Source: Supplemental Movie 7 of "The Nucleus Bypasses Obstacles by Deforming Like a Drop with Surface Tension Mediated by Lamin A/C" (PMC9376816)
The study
The authors culture cells on arrays of slender, flexible, fibronectin-coated vertical PDMS microposts (about 1 µm wide, about 5 µm tall, spaced closer than a nuclear diameter) and film how the nucleus behaves when the migrating cell meets them, and what the nuclear lamina protein lamin A/C contributes.

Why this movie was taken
It tests a lamin A mutant. The cell is a mouse embryonic fibroblast lacking the Lmna gene (Lmna-/-), transfected with GFP-Lamin A S22A/S392A, a form that cannot be phosphorylated at those two sites. Green is the GFP-tagged mutant lamin A, mainly at the nuclear lamina; red is rhodamine-fibronectin on the microposts; blue/cyan is DNA (NucSpot Live 650). Left panel: green and red. Right panel: the same field with DNA and what looks like a transmitted-light image (not stated in the paper). Confocal time-lapse; printed clock (hh:mm) from 00:00 to 20:45. Scale bar 10 µm. White arrowheads added by the authors may appear; some frames are repeated.

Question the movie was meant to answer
How do the shape, surface and position of a nucleus carrying only this mutant lamin A change over time among the microposts?

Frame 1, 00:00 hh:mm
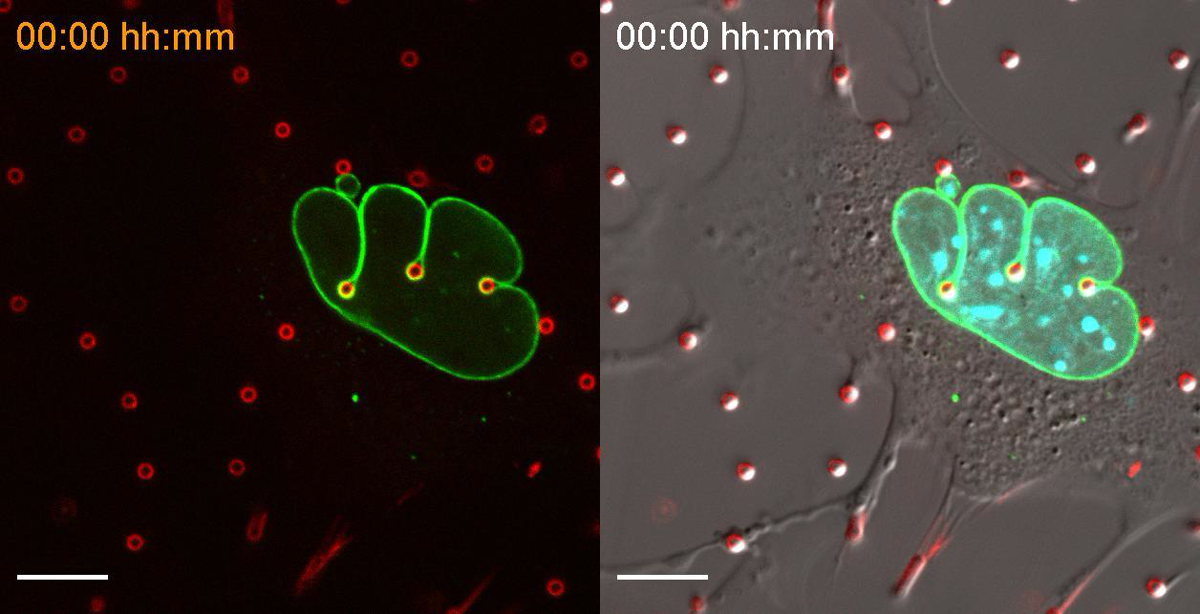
The nucleus is already wrapped around the microposts, and its mutant lamina has stayed continuous. In a migrating fibroblast, actomyosin and microtubule motors pull and push the nucleus through LINC complexes, while the lamin A/C meshwork under the inner membrane resists bending and stretching. Phosphorylation at S22 and S392 is known to loosen lamin A filaments, releasing subunits into the nucleoplasm, most completely in mitosis. The S22A/S392A form should stay assembled, so this Lmna-/- cell tests how a nucleus relying on it for its A-type lamina (B-type lamins are presumably still present) deforms and recovers among obstacles.

Three posts sit at the ends of deep clefts, each lined by GFP-lamin A that also rings the post. All three clefts open on the same side, dividing that side into rounded lobes, while the opposite edge is smooth. Probably the lobes advanced past the posts and pressed together behind them, making the bright seams of two apposed envelope layers; one frame cannot prove that direction. DNA fills the lobes, with compact chromocenters, as in an interphase mouse nucleus. Nucleoplasmic GFP is low, consistent with mostly polymerised lamin. A small lamin-bounded body containing DNA touches one lobe beside another post: a micronucleus or a narrow-necked bleb.

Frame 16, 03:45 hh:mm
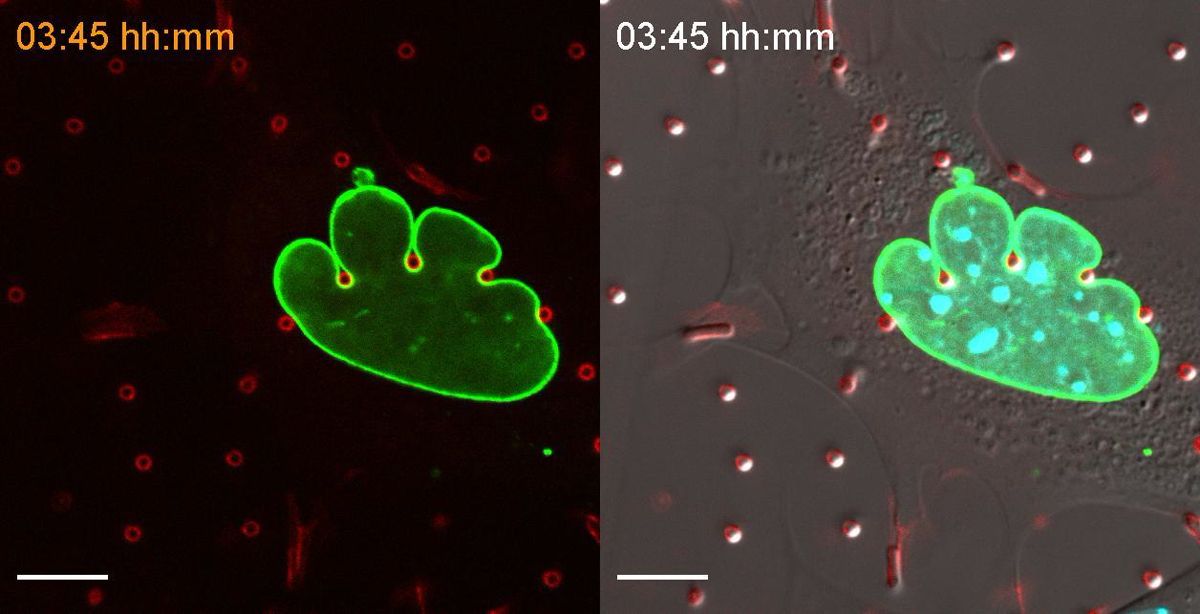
The nucleus partly backs out of the posts, then wavers, so the indentations its mutant lamina held are at least partly reversible. Its smooth edge advances nearly 4 µm in the first hour, most of it in 30 minutes, gives up about 3 µm by 03:15 and regains about half of that by 03:45. The outermost lobe shortens by 5–6 µm for good, and its cleft opens into a notch. The middle lobe retracts about 3 µm by 00:45 but re-extends fully by 02:15, and the seam beside it stays narrow, so the recoil is uneven. A new notch deepens at a fourth post. Cytoskeletal pulling that fluctuates over tens of minutes probably drives this, with lamina elasticity helping lobes round up. The cell is certainly contractile, since it bends posts at its periphery.

The small body rides from the mouth of the outermost cleft to the middle lobe's tip, crumpled by 03:45. Interior GFP-lamin A roughly doubles at steady focus, and specks and short rods appear inside the nucleus, perhaps lamin assemblies or envelope folds; continued expression could explain the brightening. Chromocenters stay compact, consistent with interphase.

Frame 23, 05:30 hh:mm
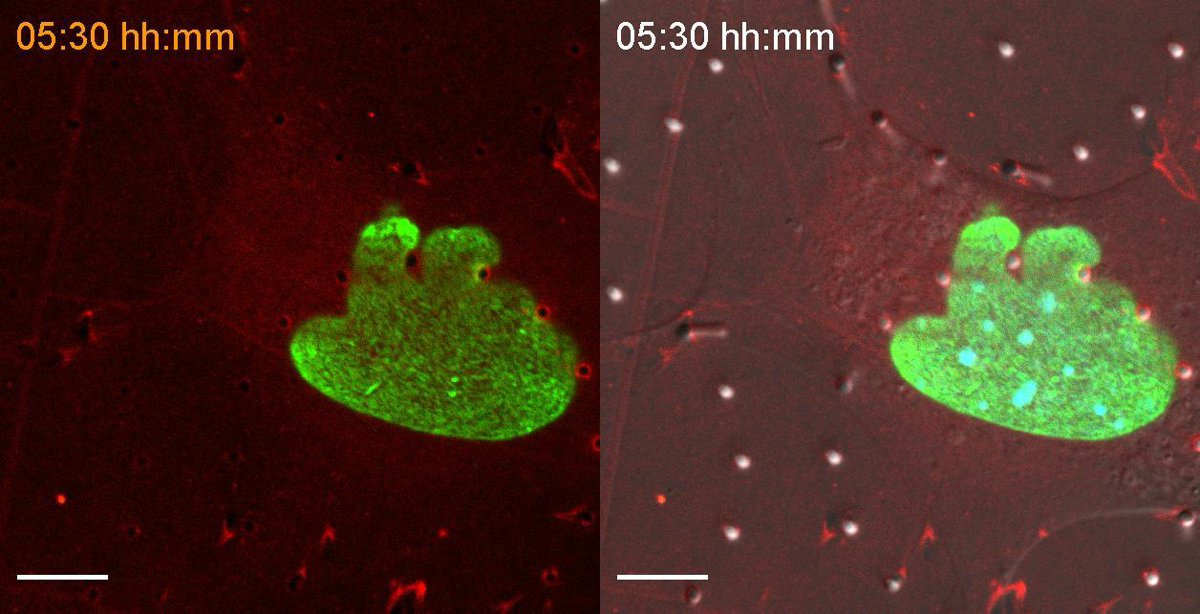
The nucleus withdraws further from the posts, steadily from 04:30 to 05:30 after about 45 minutes of near standstill. Its smooth edge advances about 4 µm over the whole interval, and the outermost lobe collapses into a low shoulder between 04:45 and 05:00, freeing its cleft so that the first post now lies against the middle lobe's flank. The two central lobes persist on either side of the second post, first pressed together beyond it and then parted, and the further lobe hooks around the third post. Withdrawal therefore remains lobe by lobe, probably because cytoskeletal pulling moves the nucleus bodily while posts hold the remaining lobes back. A nondividing lamin A does not prevent lost indentations from smoothing out.

From 05:15 the focal plane drops toward the substrate, shown by fibronectin on the floor, so the dense GFP-lamin A texture is the basal lamina seen face-on, not lamin dispersing into the nucleoplasm. It looks mottled but without large gaps; short rods persist within or near it. Compact chromocenters still indicate interphase. The small body remains attached at 05:15, then blurs out of focus.

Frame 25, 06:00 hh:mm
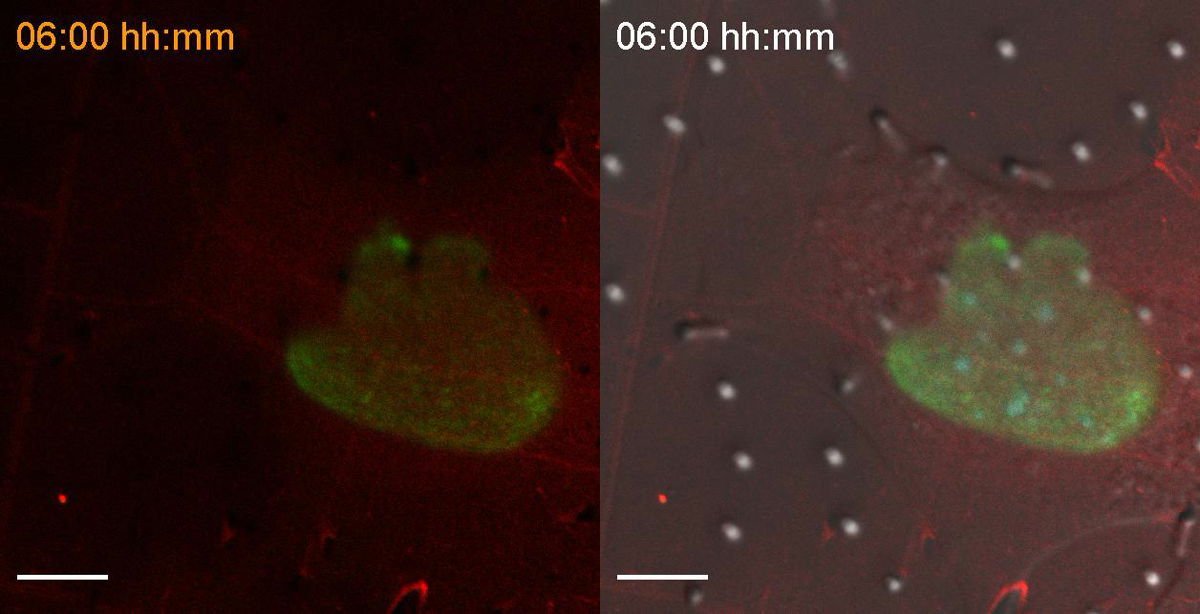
The nucleus keeps creeping away from the posts as one body. Its chromocenters shift about 1–2 µm in the same direction as the smooth edge, so this is real transport and not just an outline that changes with focal depth. The move is modest and fairly even. One end of the nucleus draws inward and separates from two posts it had been touching, and that flank rounds off. Both central lobes persist, shorter beyond the post between them, as expected if cytoskeletal pulling moves the nucleus while posts still obstruct the lobes. The hook around the neighbouring post also looks more open, though defocus makes its depth uncertain.

GFP-lamin A, DNA and the posts' fibronectin rings all fade together as focus moves further off the nucleus, so the dimming is not evidence of lamin disassembly. The vanished rods and mottling are likewise unresolved. A bright lamin patch remains at one lobe's tip, and the chromocenters, where visible, remain discrete, as in interphase.

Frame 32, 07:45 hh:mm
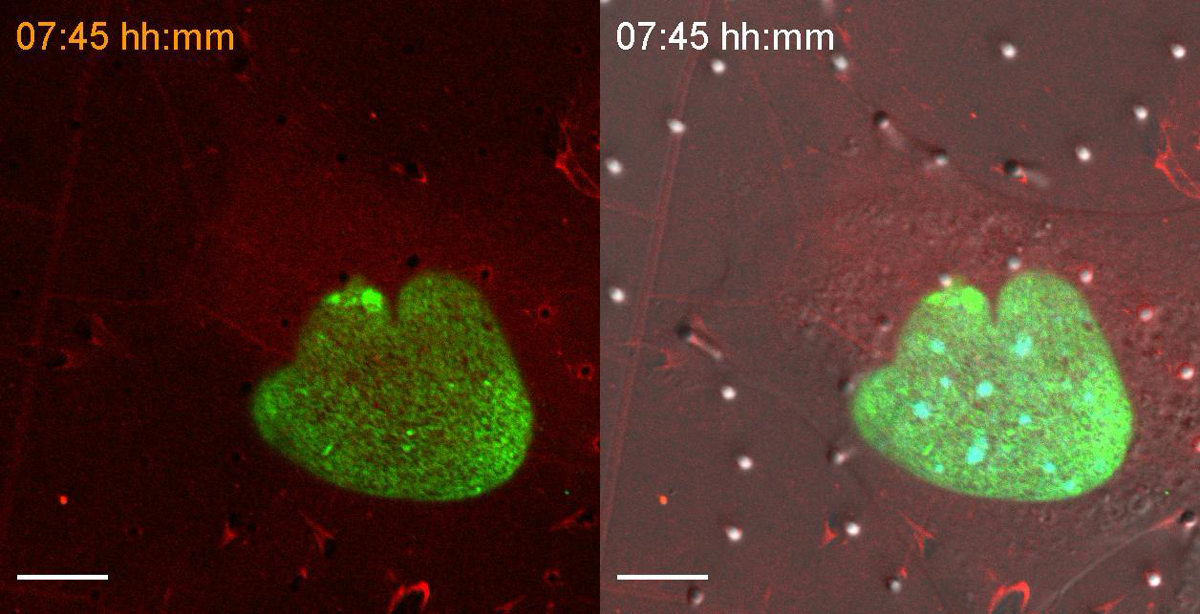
The nucleus now pulls almost free of the posts, yet a cleft outlasts the post that occupied it. The whole body keeps travelling toward its smooth side, steadily at about 3 µm per hour, and the chromocenters move with it in a largely unchanged pattern. By 07:00 the post between the two central lobes stands at the mouth of its cleft; by 07:45 it is outside, while the narrow, empty slit has been carried along, about 4 µm deep. An obstacle is therefore not needed to hold the lobes apart from moment to moment. The indentation may relax slowly because the mutant lamina remodels poorly, or cytoskeletal filaments may hold it; without a comparison cell, this movie cannot tell.

The hook around the third post is gone, and that post now lies outside the rounded lobe that held it. The other central lobe, whose flank lay along the first post, now ends against that post with bright GFP-lamin A clumps at its tip, possibly crumpled envelope or the small body. Mottled lamina and rods reappear as focus returns, supporting defocus as the cause of the earlier dimming.

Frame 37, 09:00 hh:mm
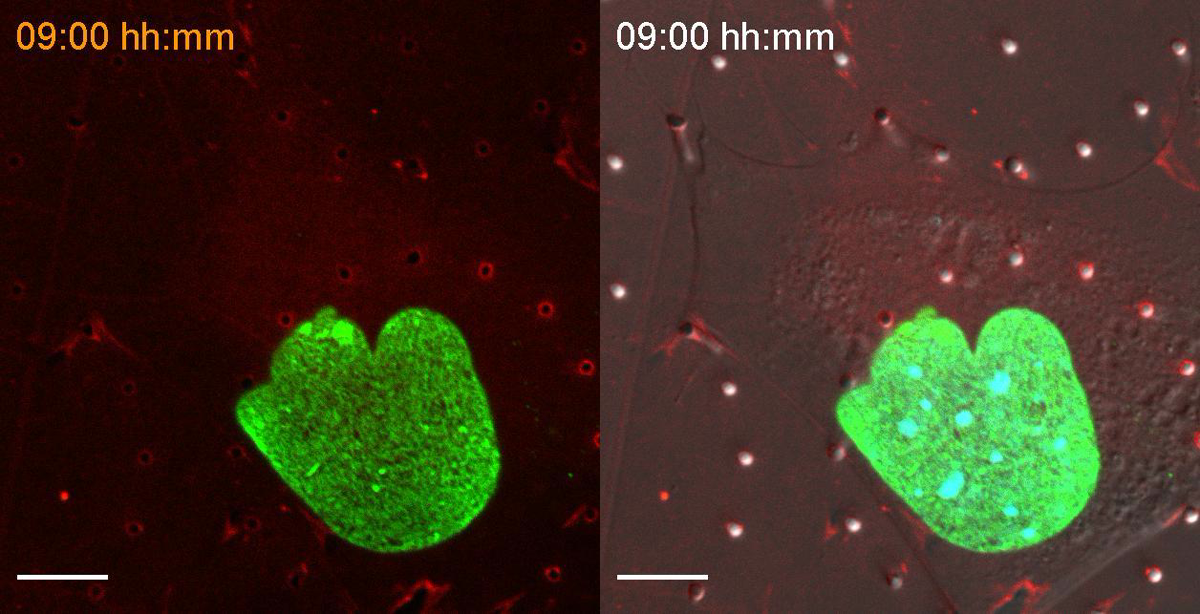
The nucleus clears both posts beside its central cleft, then deforms as it travels. It is slow until about 08:15, then its leading edge speeds up to roughly 8 µm per hour. Chromocenters on the far side move about 6 µm, but those near the blunt corner beside the clump-bearing lobe move only 2–3 µm, so the nucleus shears and turns slightly while lengthening along its path. The flank running from that corner flattens as a thin line appears beside it in the transmitted-light image. This is probably the cell edge or an actin cable; meanwhile a post farther out on that side bends, trailing fibres, as the cell margin seems to retract. Contractility could therefore both squeeze and drive the nucleus.

The empty slit opens into a broad V but stays about 4 µm deep: relaxation is slow and partial. A small lamin-lined knob reappears at the clump-bearing lobe's tip, favouring an attached bleb or the small body. The lamina stays continuous, the rod persists and chromocenters remain compact.

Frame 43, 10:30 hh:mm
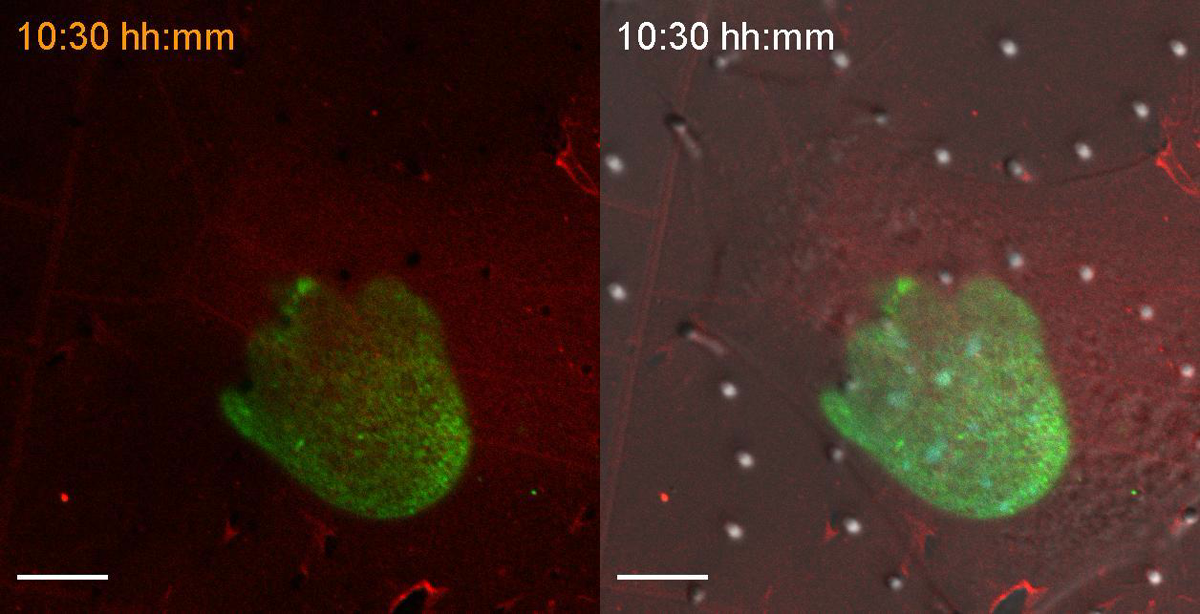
The nucleus reverses and moves back into the posts, so its earlier escape was temporary. After a last small advance until 09:15, its smooth edge retreats slowly, then faster after 09:45, about 4 µm in all. Chromocenters shift about 4–5 µm the same way while the posts stay put, so this is transport of the whole nucleus. The balance of cytoskeletal pulling has probably switched; one outlying post tilts from about 09:45 and looks straighter by 10:30, consistent with shifting traction.

The lobed side deforms again on contact. One post now stands at the mouth of the surviving central notch, so the two lobes pass on either side of it; a second indents the clump-bearing lobe, and a dark notch, probably a third post, sets off the blunt corner as a finger. The GFP-lamin A clumps spread into a ragged fringe, suggesting crumpled envelope caught there.

From 10:15 lamin, DNA and post rings dim together as focus shifts, so lamin loss cannot be inferred. Chromocenters stay discrete.

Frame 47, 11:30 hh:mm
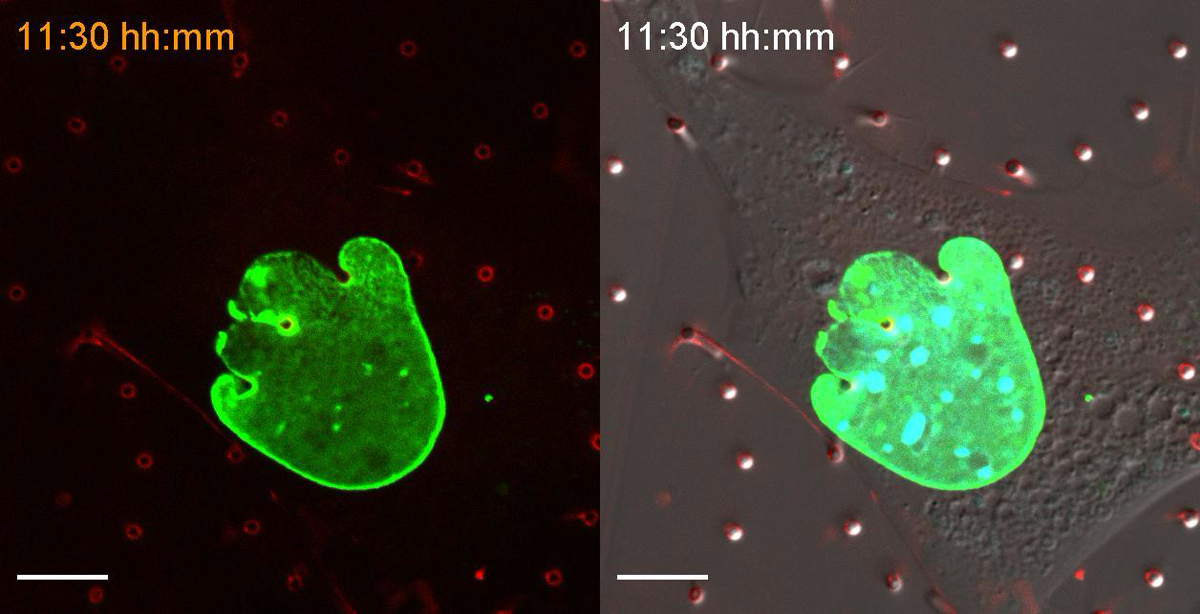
The nucleus keeps moving back into the array and wraps three posts again. Its smooth edge retreats about 3 µm, mostly before 11:00, and chromocenters travel about 3–4 µm the same way. The far lobe meanwhile extends about 4 µm past its post and curls around it. Cytoskeletal force probably drives the nucleus forward while posts hold it locally. This supports the first note's guess that lobes advance around posts and leave clefts behind.

With focus back at mid-nucleus, the third post is confirmed inside the notch behind the blunt finger. The middle post sits at the inner end of a narrow cleft lined by GFP-lamin A, and dense clumps at its mouth suggest folded envelope. The lamina is sharp around the smooth side, confirming that the earlier dimming was not disassembly. Lobes near the clumps look lacy and partly lamin-poor, either uneven lamina or surface seen face-on. Internal specks persist; chromocenters remain compact. The flattened flank lies beside the cell margin, marked by a fibronectin strand, supporting lateral squeezing.

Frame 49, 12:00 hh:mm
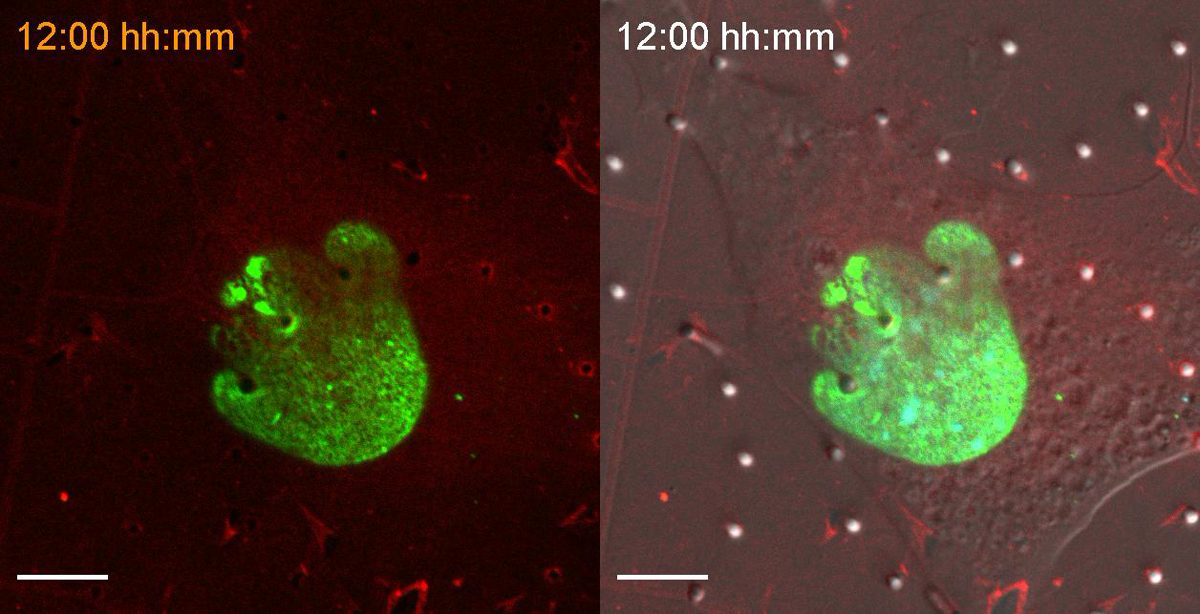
The nucleus keeps pushing into the array, and its far lobe wraps further around its post. The smooth trailing edge retreats about 2–3 µm, with chromocenters shifting about 2–3 µm the same way, while the far lobe extends nearly 2 µm and bends over its post. The finger still curls around the third post, and the middle post stays lodged in its cleft. Local obstruction, with cytoskeletal force carrying the rest forward, remains the likeliest cause.

By 12:00 focus has dropped to the floor, so the mottled GFP-lamin A is mainly basal lamina seen face-on, and the lost rim and dimmer DNA do not indicate disassembly. The clumps at the middle cleft stay bright and become lacier, probably crumpled envelope reaching near the basal surface. The lobe between them and the finger was already lamin-poor and patchy at 11:45, before most of the focus drop, which suggests a locally thin or uneven lamina. No rupture is demonstrated.

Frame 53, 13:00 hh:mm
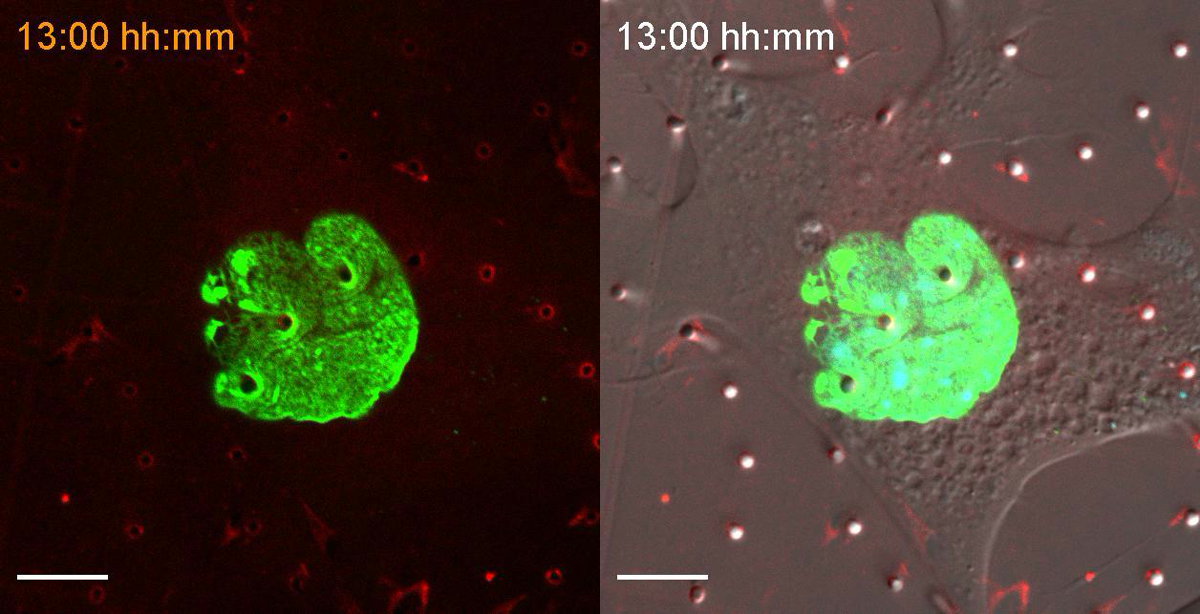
The nucleus is now being shortened against the posts, and its surplus lamina buckles. The smooth trailing edge advances about 5 µm, faster after 12:30, and a large chromocenter near it moves about 4 µm. The far lobe advances only about 1 µm, then nearly stalls. Its post becomes enclosed as the lobe swells against its neighbour and their notch narrows to a cleft, supporting the idea that lobes close up behind posts.

The rear rim is smooth at 12:30, crumpled by 12:45 and scalloped by 13:00, when dark creases also run from near the middle and far posts across the lamina. These creases probably mark envelope folding out of the focal plane, not tears, as an assembled lamina resists shrinking its area. The cell margin behind the nucleus retracts toward it, so rear contraction could supply the push, though pulling from ahead is not excluded.

The clumps and lacy lobe persist, and chromocenters stay compact. Intermittent dimming follows focus.

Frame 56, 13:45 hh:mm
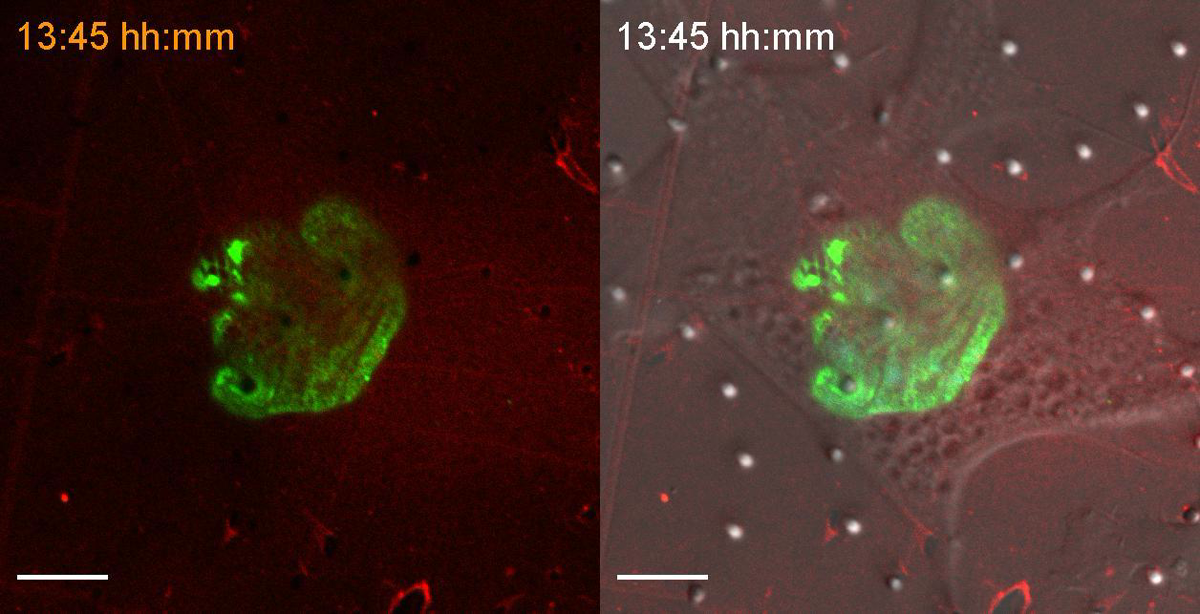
The nucleus continues to be pressed into the array, but slowly, and its surplus lamina now looks gathered into folds along the rear. The smooth trailing edge moves in by about 1–1.5 µm, nearly all by 13:15, then stalls. Chromocenters shift only about 1 µm, while the far lobe creeps nearly 2 µm farther past its post. All three posts stay engulfed, so the net result is slight squeezing forward, with local obstruction.

By 13:45 parallel ridges of GFP-lamin A run along the rear flank, where the rim was scalloped, probably compression wrinkles in an assembled lamina; pressing cytoskeletal cables could also groove it. The concave cell margin behind draws in about 4 µm as the tail narrows, supporting rear contraction.

At 13:15, in mid-nuclear focus, the lacy lobe has a bright lamin edge around a poorer interior, which argues against a large rupture there. Later lamin and DNA dimming follows focus falling to the floor, where the clumps remain bright.

